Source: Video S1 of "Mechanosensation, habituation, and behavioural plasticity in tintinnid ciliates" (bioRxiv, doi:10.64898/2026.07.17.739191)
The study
The authors collect live tintinnids, single-celled marine planktonic ciliates, from coastal plankton at Teignmouth, UK, and use high-speed imaging to study how single cells swim, beat their cilia and respond to mechanical stimuli.

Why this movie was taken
It is part of the basic description of unstimulated behaviour, before any touch or vibration experiments. One Schmidingerella sp. cell is held by a pipette. The cell sits in a transparent vase-like shell (lorica); at its anterior end a ring of long, feather-like compound cilia (membranelles), the ciliary band, protrudes into the fluid. The water is seeded with passive 1 µm tracer beads, the small dots, which show the flow. Bright-field, single panel, no genetic marker. Recorded at 800 fps, stated playback 80 fps (10 times slowed); the clock runs from 0.000 to 2.496 s. The file seems to hold repeated frames and fewer distinct ones than recorded. Scale bar 50 µm.

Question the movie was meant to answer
How do the cilia beat, how does the surrounding fluid move, and does either change over time?

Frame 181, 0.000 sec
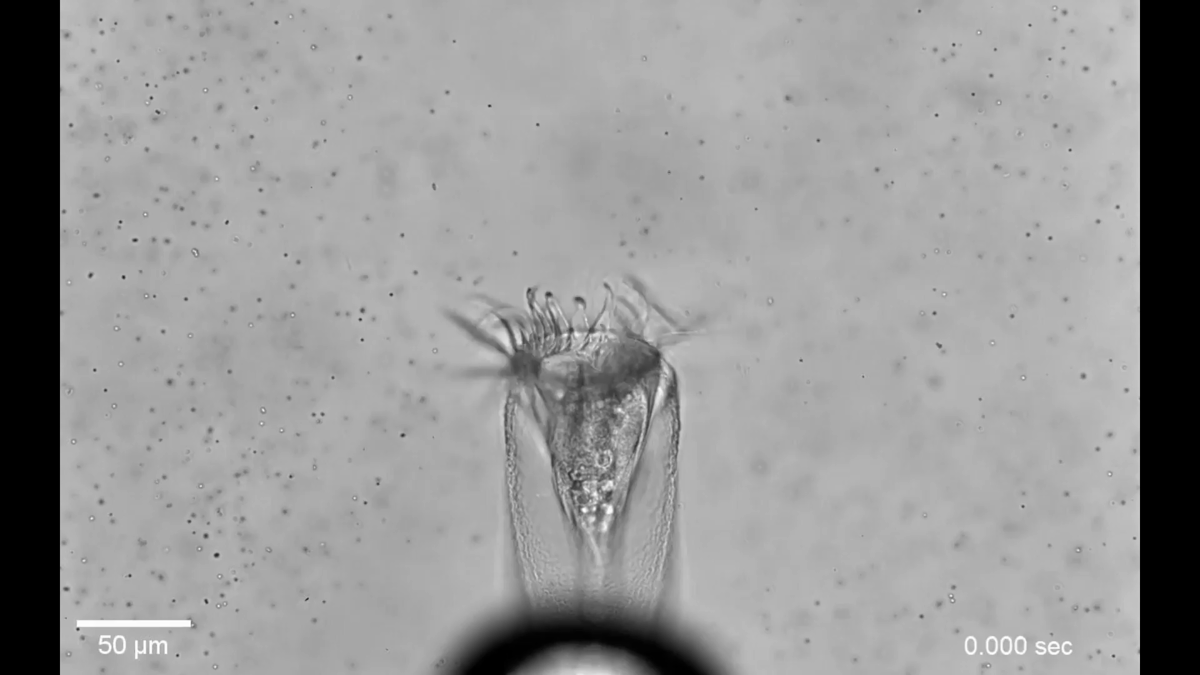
A Schmidingerella cell sits extended at the mouth of its lorica, with its feeding and swimming apparatus deployed. The cone-shaped body narrows to a thin posterior stalk, which in tintinnids anchors the cell to the lorica and can contract to pull it inside. Here the stalk runs down toward the held end and the oral rim stands at the lorica opening, so the cell is not withdrawn. Refractile bodies packed in the posterior cytoplasm are probably food vacuoles or storage granules.

Each membranelle is a plate of many cilia that beat as one unit, driven by dynein sliding microtubules within each axoneme. In ciliates generally, neighbouring membranelles beat with a phase lag, forming metachronal waves that propel the cell and draw prey toward its mouth. With the lorica held by the pipette, that thrust should go into pumping water, which the beads will report.

The membranelles are caught in different postures around the rim, some upright with hooked tips and others swept outward over the lorica edge. This fits an active band at staggered phases, but one frame cannot establish beating, its direction or the flow. The coming frames test whether the unstimulated beat and its current stay steady or change.

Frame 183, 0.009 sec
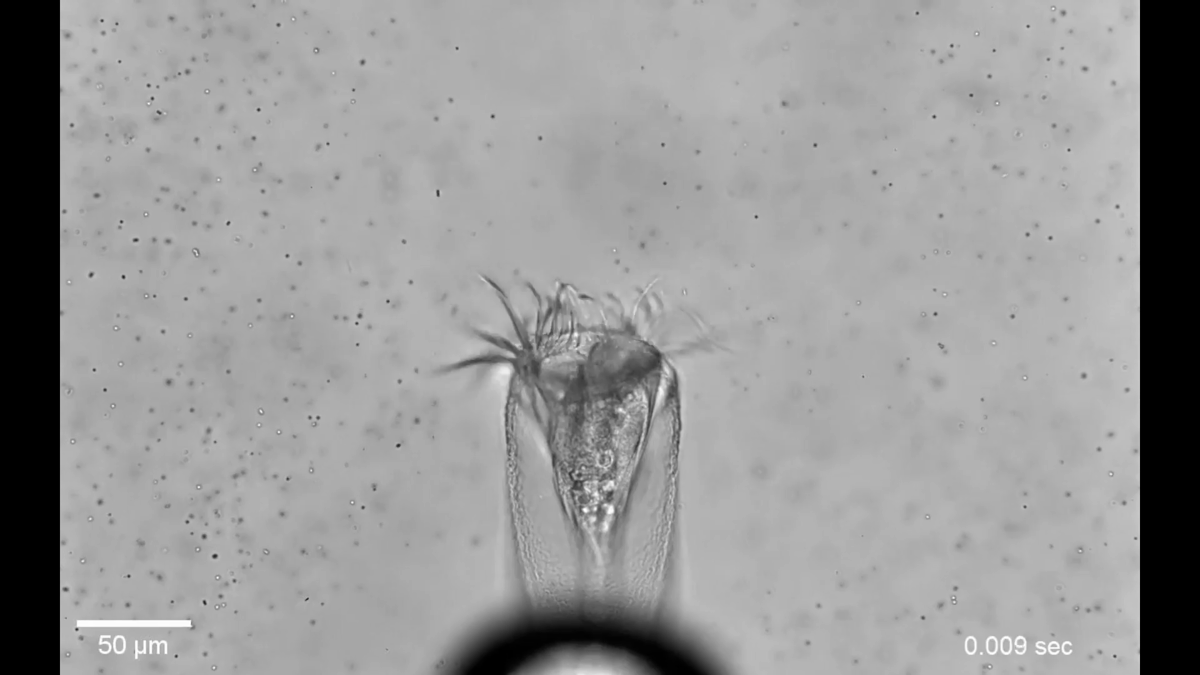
The membranelles are beating, and the tethered cell is pumping water. Within 9 ms the hooked tips over the oral rim have given way to a converging tuft, and the fan on one flank has rearranged into separate blades, from forward-slanting to swept out over the lorica edge. Body, stalk and lorica hold still, so the change comes from active ciliary bending and not from contraction of the cell.

The beads now give the current's direction. Those ahead of the cell move back toward the band, tending to converge on its axis, while those beside the lorica drift backward and outward. Displacements of roughly 3–6 µm suggest several hundred µm/s, the backward stream that would drive a free cell forward and that in ciliates generally brings in prey.

Neighbouring membranelles remain at different stages, consistent with metachrony, but two frames cannot give wave direction or beat frequency: individual blades may have swung through much of a cycle unseen.

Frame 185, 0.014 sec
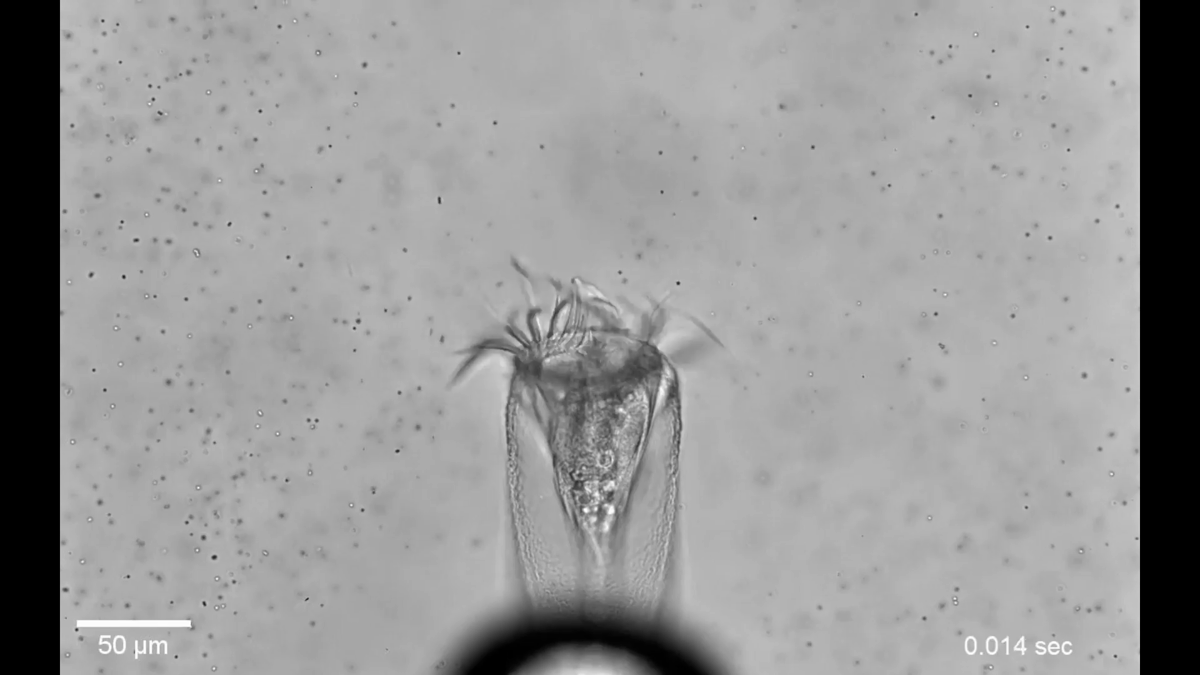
The membranelles carry on beating, and within 5 ms several pass to another part of their stroke. On one flank the outermost blades now arch backward past the lorica edge with their tips trailing, as expected late in a power stroke, while neighbours nearer the axis are shorter and strongly hooked, possibly in recovery. On the opposite flank a single blade arcs outward beside a smeared wedge, probably membranelles moving fast within the exposure.

A dark lobe that lay across the oral rim has vanished, exposing the rim again. It was probably membranelles sweeping over the side facing the viewer rather than part of the body, which keeps its shape.

Beads ahead of the band travel about 3–5 µm toward it, roughly 0.6–1 mm/s, while one farther to the side moves less than 1 µm. This fits a current driven by the band and weakening away from it. The rate is somewhat above the earlier estimate, but too few beads were followed to call it acceleration.

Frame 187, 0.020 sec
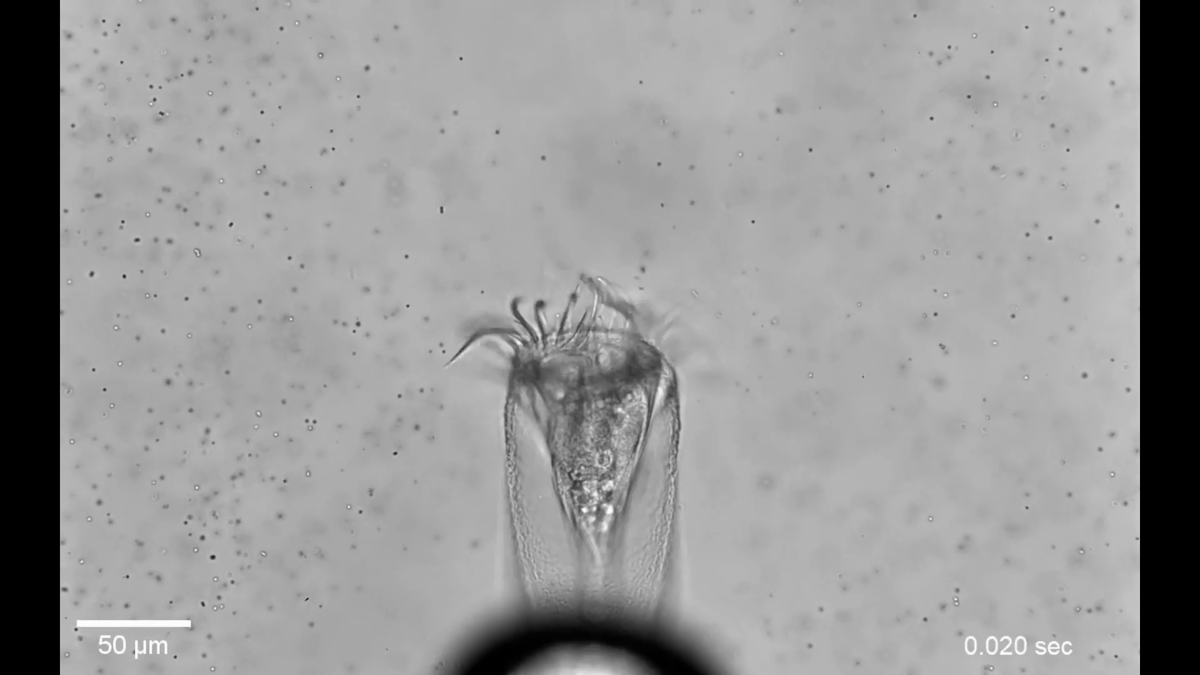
The band keeps beating, and its membranelles now form a graded series of postures, as a metachronal wave would produce. On one flank, a long blade arches far out over the lorica edge, followed toward the axis by two with tightly curled tips and then straighter, upright ones. The curled blades are crisp, so they were probably moving slowly during the exposure, perhaps in recovery. The opposite flank has lost its outswept blade and shows only faint smears, from fast strokes or defocus. A dark veil partly crosses the oral rim again, supporting the view that the earlier lobe was passing membranelles. Wave direction still cannot be read.

The current continues. A bead ahead of and lateral to the band moves back about 4 µm (roughly 0.7 mm/s), and beads just beyond the outswept tips seem to move 5–8 µm, while those farther back beside the lorica shift about 1 µm or less. The pumping is therefore strongest around the band. Body and stalk stay extended, with no sign of withdrawal.

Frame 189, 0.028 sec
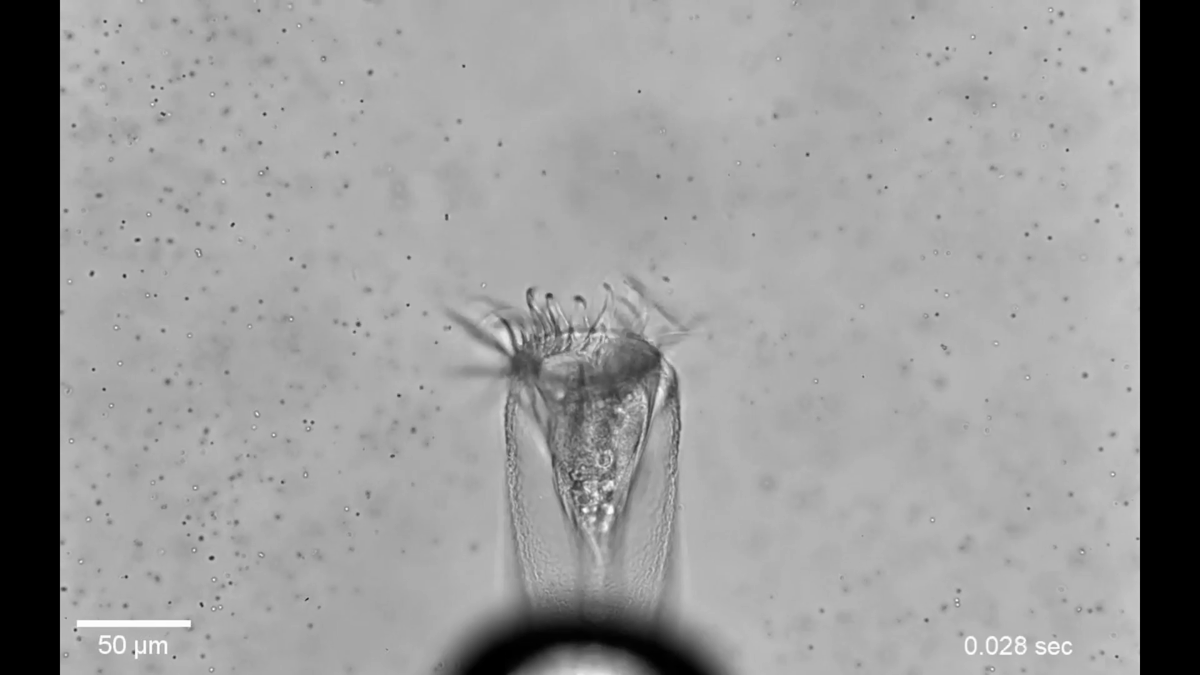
The membranelles keep beating at staggered phases, and hooked postures now extend across more of the band. One flank showed two tightly curled tips and a straighter neighbour; now four crisp tips curl to varying degrees, the added ones nearer the axis. A metachronal wave shifting toward the axis could do this, but 8 ms may cover much of a beat, so its direction remains unproven. Beyond them, the crisp arching blade has given way to smeared, straighter blades, probably fast power strokes beside slower recovering neighbours. The opposite flank's folded veil has separated into slanting blades, and a dark lobe again covers part of the oral rim, supporting passing membranelles.

Most beads ahead of the band move about 4–6 µm toward it, roughly 0.5–0.8 mm/s, while several well to the side shift only about 1 µm or less. The current therefore shows no clear change in speed, and the cell remains extended.

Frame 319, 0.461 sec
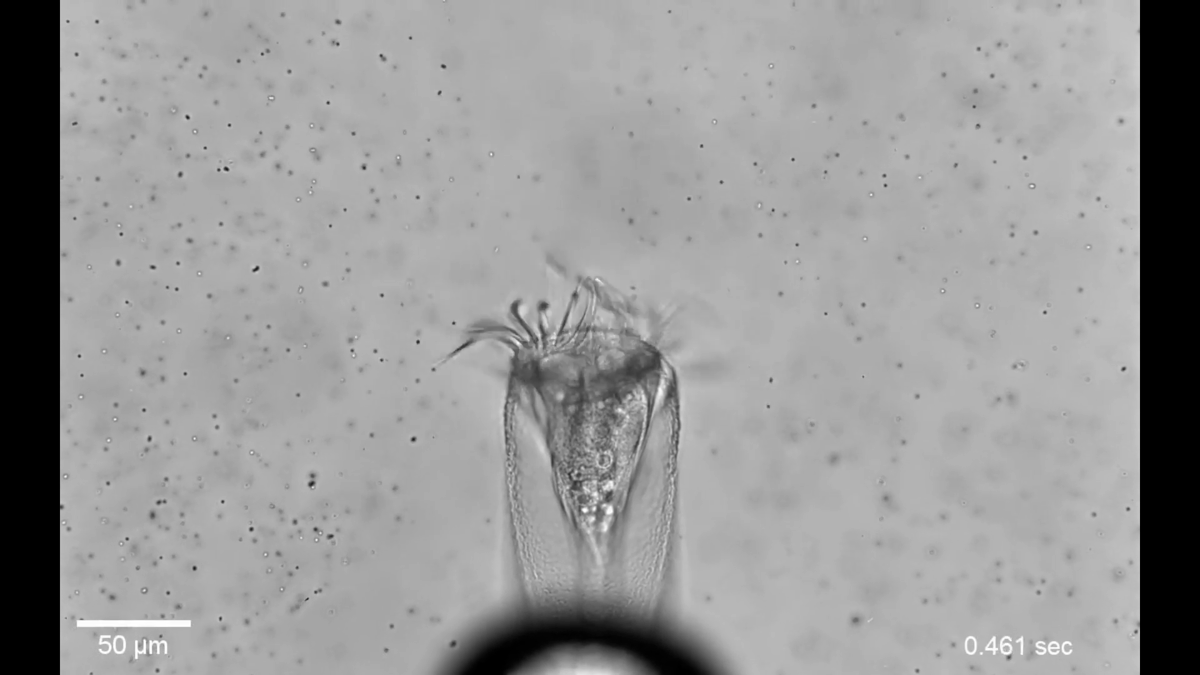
The unstimulated cell is keeping up a steady, repeating beat, and its membranelles keep their phase order around the band. The current arrangement, an outer blade arched back over the lorica edge, two curled neighbours and then a forward tuft, closely matches the band 27 ms earlier and resembles that described at 0.020 s. This suggests about 37 beats per second, although sparse sampling also allows a multiple of that. The wider spread of hooked tips at 0.028 s was therefore a phase of this cycle, not a change in beating. The dark lobe also comes and goes within the cycle, as passing membranelles would.

Different beads now occupy the field, but the current keeps its direction. Those ahead still approach the band, and a bead cluster beside the lorica drifts outward and backward at only about 0.2 mm/s.

The body and stalk remain extended. In other ciliates calcium entry triggers ciliary reversal; seeing neither reversal nor withdrawal here, I would guess that ciliary calcium stays low.

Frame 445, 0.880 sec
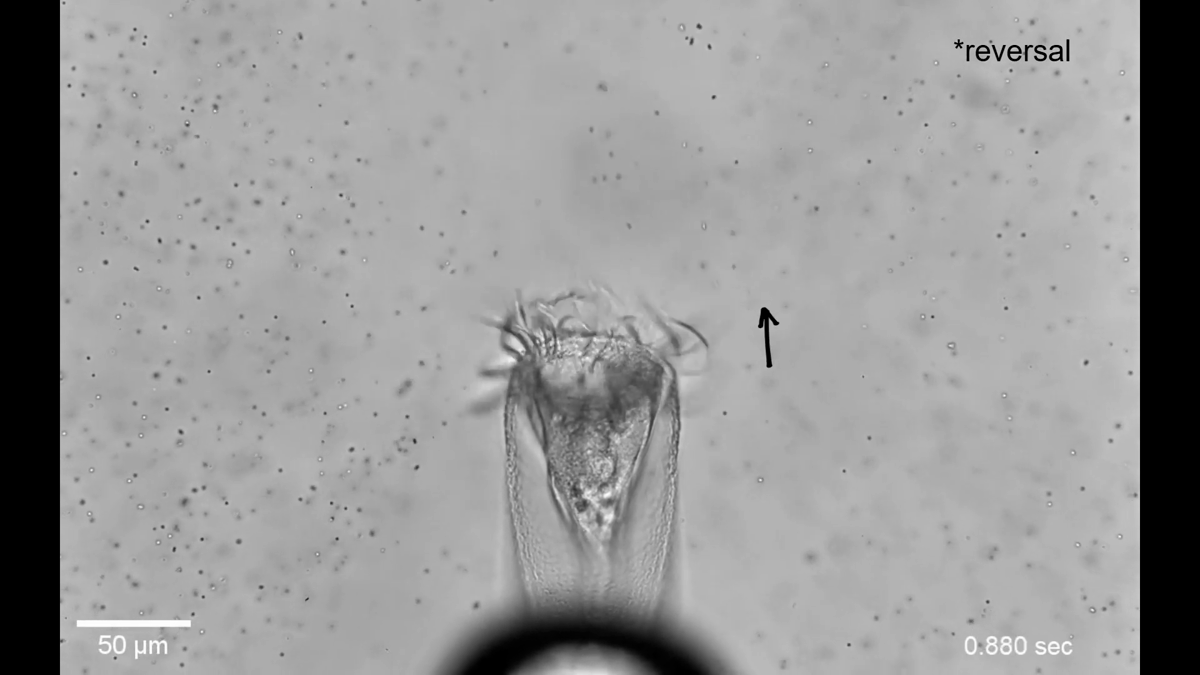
The cell has reversed its pumping. The switch came at about 0.65 s and took only a beat or two: at 0.641 s the membranelles still kept their forward pattern, while from about 0.66 s they bend differently. Water roughly 70–120 µm ahead, which had approached at about 0.5 mm/s, turned within about 50 ms and left at 1.2–1.4 mm/s. Beads beside the lorica creep forward and inward at about 0.3–0.5 mm/s, as the authors' "reversal" label and arrow indicate. On a free cell this should produce backward thrust.

The membranelles also beat faster. Their rate jumped from 36–37 to about 48 per second and is already easing to about 42–43. Many now curl over the oral rim, while outer blades sweep sideways or loop outward.

The body slid about 3 µm deeper into the still lorica within the first beats, and its contents shifted. This is far short of withdrawal; reversed thrust or slight stalk contraction could explain it.

With no stimulus applied, the switch seems spontaneous. In Paramecium, depolarisation admits calcium into cilia and turns the power stroke anteriorly [PMC4588038]; a similar trigger is plausible here, so my low-calcium guess cannot extend to this state.

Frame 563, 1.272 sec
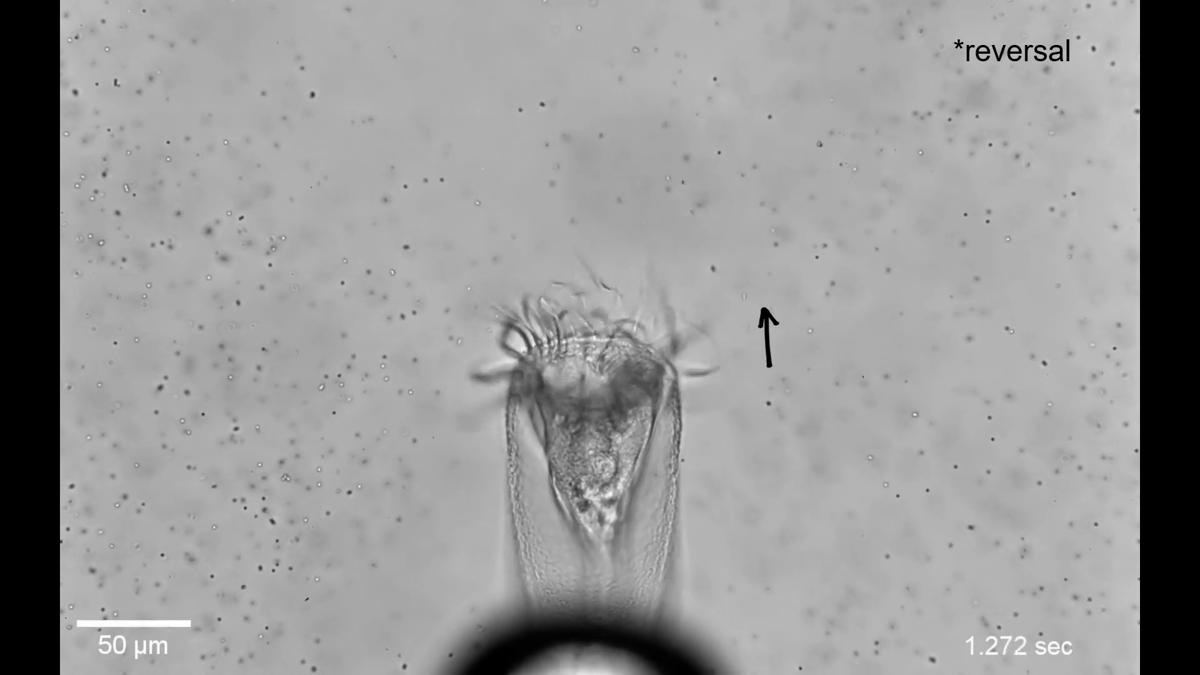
The cell has stayed in one unbroken reversal since the previous view: water ahead kept leaving anteriorly throughout the gap, so this is a sustained mode of beating. The jet is weakening, however, from about 1.2 mm/s to roughly 0.8–1 mm/s at the same distance ahead. Beads beside the lorica still travel forward and inward, up to about 0.4–0.5 mm/s.

The membranelles have slowed steadily from about 42–43 to 38–39 beats per second, nearly the forward-mode rate, although the stroke remains reversed. The initial quickening therefore fades before direction returns, and weaker pumping accompanies slower beating. Outer blades on both flanks still unfold to nearly straight lateral positions, some angled back beside the lorica edge, and forward-pointing blades follow, which suggests a redirected power stroke.

Roughly 16 cycles fit between these views, so whatever sets stroke direction persists across many beats. If calcium is the trigger, a declining ciliary level that still exceeds the threshold for reversal could explain a falling rate with unchanged direction. The body keeps its roughly 3 µm inward shift even as the jet weakens, so thrust alone does not simply set its position; sustained stalk tension is possible.

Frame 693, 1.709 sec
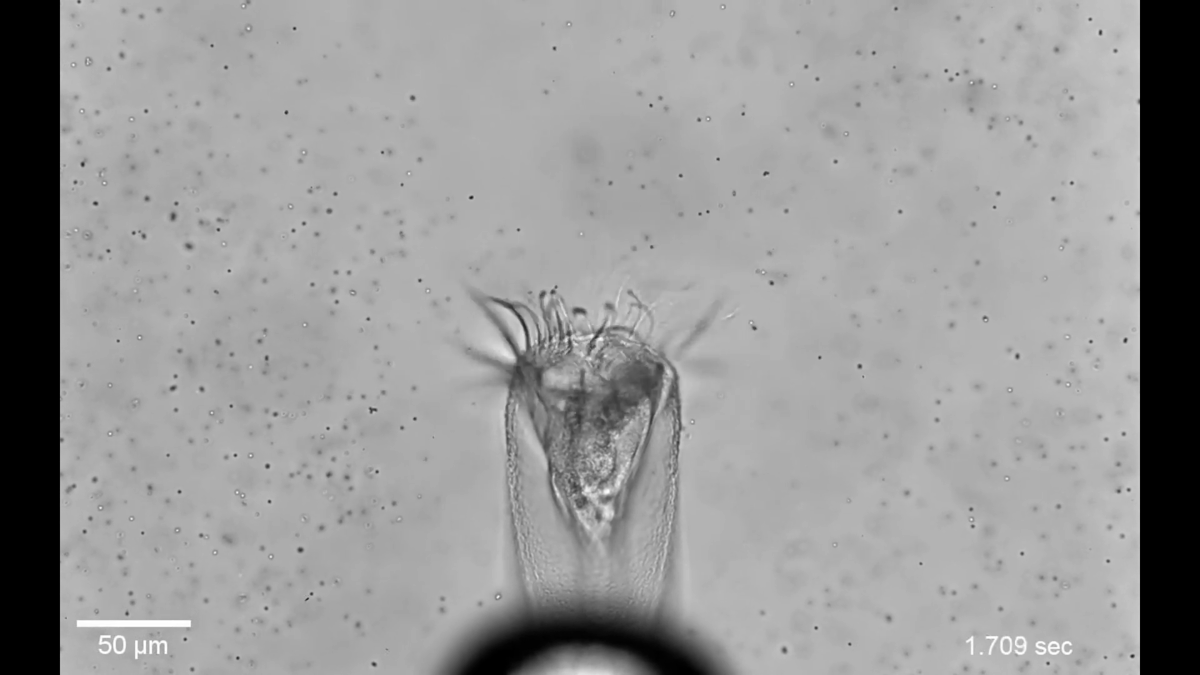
The cell has ended its reversal and is starting to pump water backward again, but only weakly. The anterior jet faded gradually: water ahead still left at about 0.5 mm/s at 1.42 s, when the authors' reversal label ends, came almost to rest near 1.5–1.55 s, and now approaches at about 0.3 mm/s. Beads beside the lorica barely move. By the flow itself, the reversal that began near 0.65 s lasted nearly 0.9 s.

The membranelles beat at about 37–38 per second, having touched 36–37 as the current stalled. The stalled current was therefore not a stopped beat; the cycling strokes gave almost no net transport. Crisp hooked membranelles again line the oral rim, probably recovering. Outer blades sweep from forward-slanting to lateral but, through more than one complete cycle, do not arch back over the lorica edge as in the first forward bout. The waveform is thus probably intermediate between the two modes.

In Paramecium, normal beating returns as calcium is removed from the cilia [PMC4588038]; a gradual version of this is plausible here. The body has moved part of the way back from its inward shift, about 1–2 µm, and its contents still look different from the start.

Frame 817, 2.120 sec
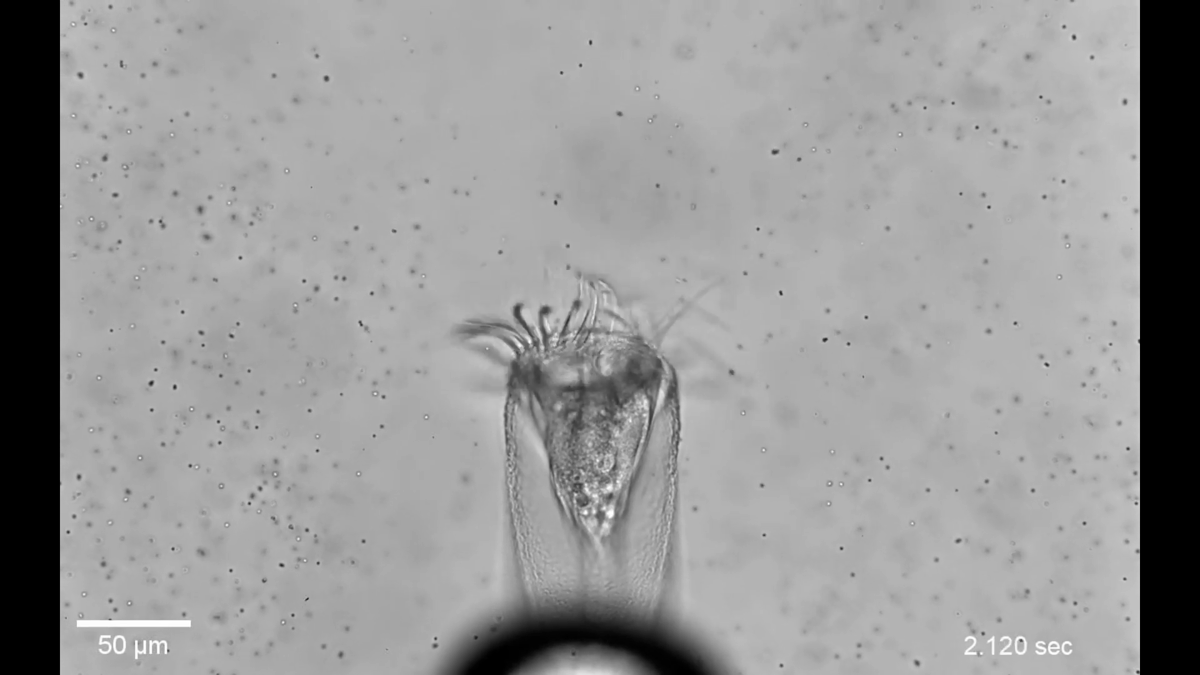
The cell is strengthening its restored backward pumping, so the return from reversal is a graded recovery. At the same distance ahead of the band, water now approaches at about 0.5 mm/s, up from about 0.3 mm/s at the previous view but still slightly below the 0.55–0.65 mm/s of the first bout. Beads well to the side approach more slowly, and those beside the lorica move only about 0.1 mm/s.

The membranelles complete a cycle in about 26–27 ms, near 38 beats per second, having risen slightly to 38–39 near 1.9 s. Curled blades along the rim, probably recovering, alternate with long blades that extend outward and begin to bend back. Because the rate is already at or above the first forward rate, the weaker current probably reflects a stroke that has not fully regained its backward sweep.

Stroke direction, strength and rate thus recover on different schedules. If calcium drove the reversal, it may still be falling in the cilia, or its downstream effects may be wearing off. The body has slid back to within about 1 µm of its first position, and its contents are returning toward their starting appearance.

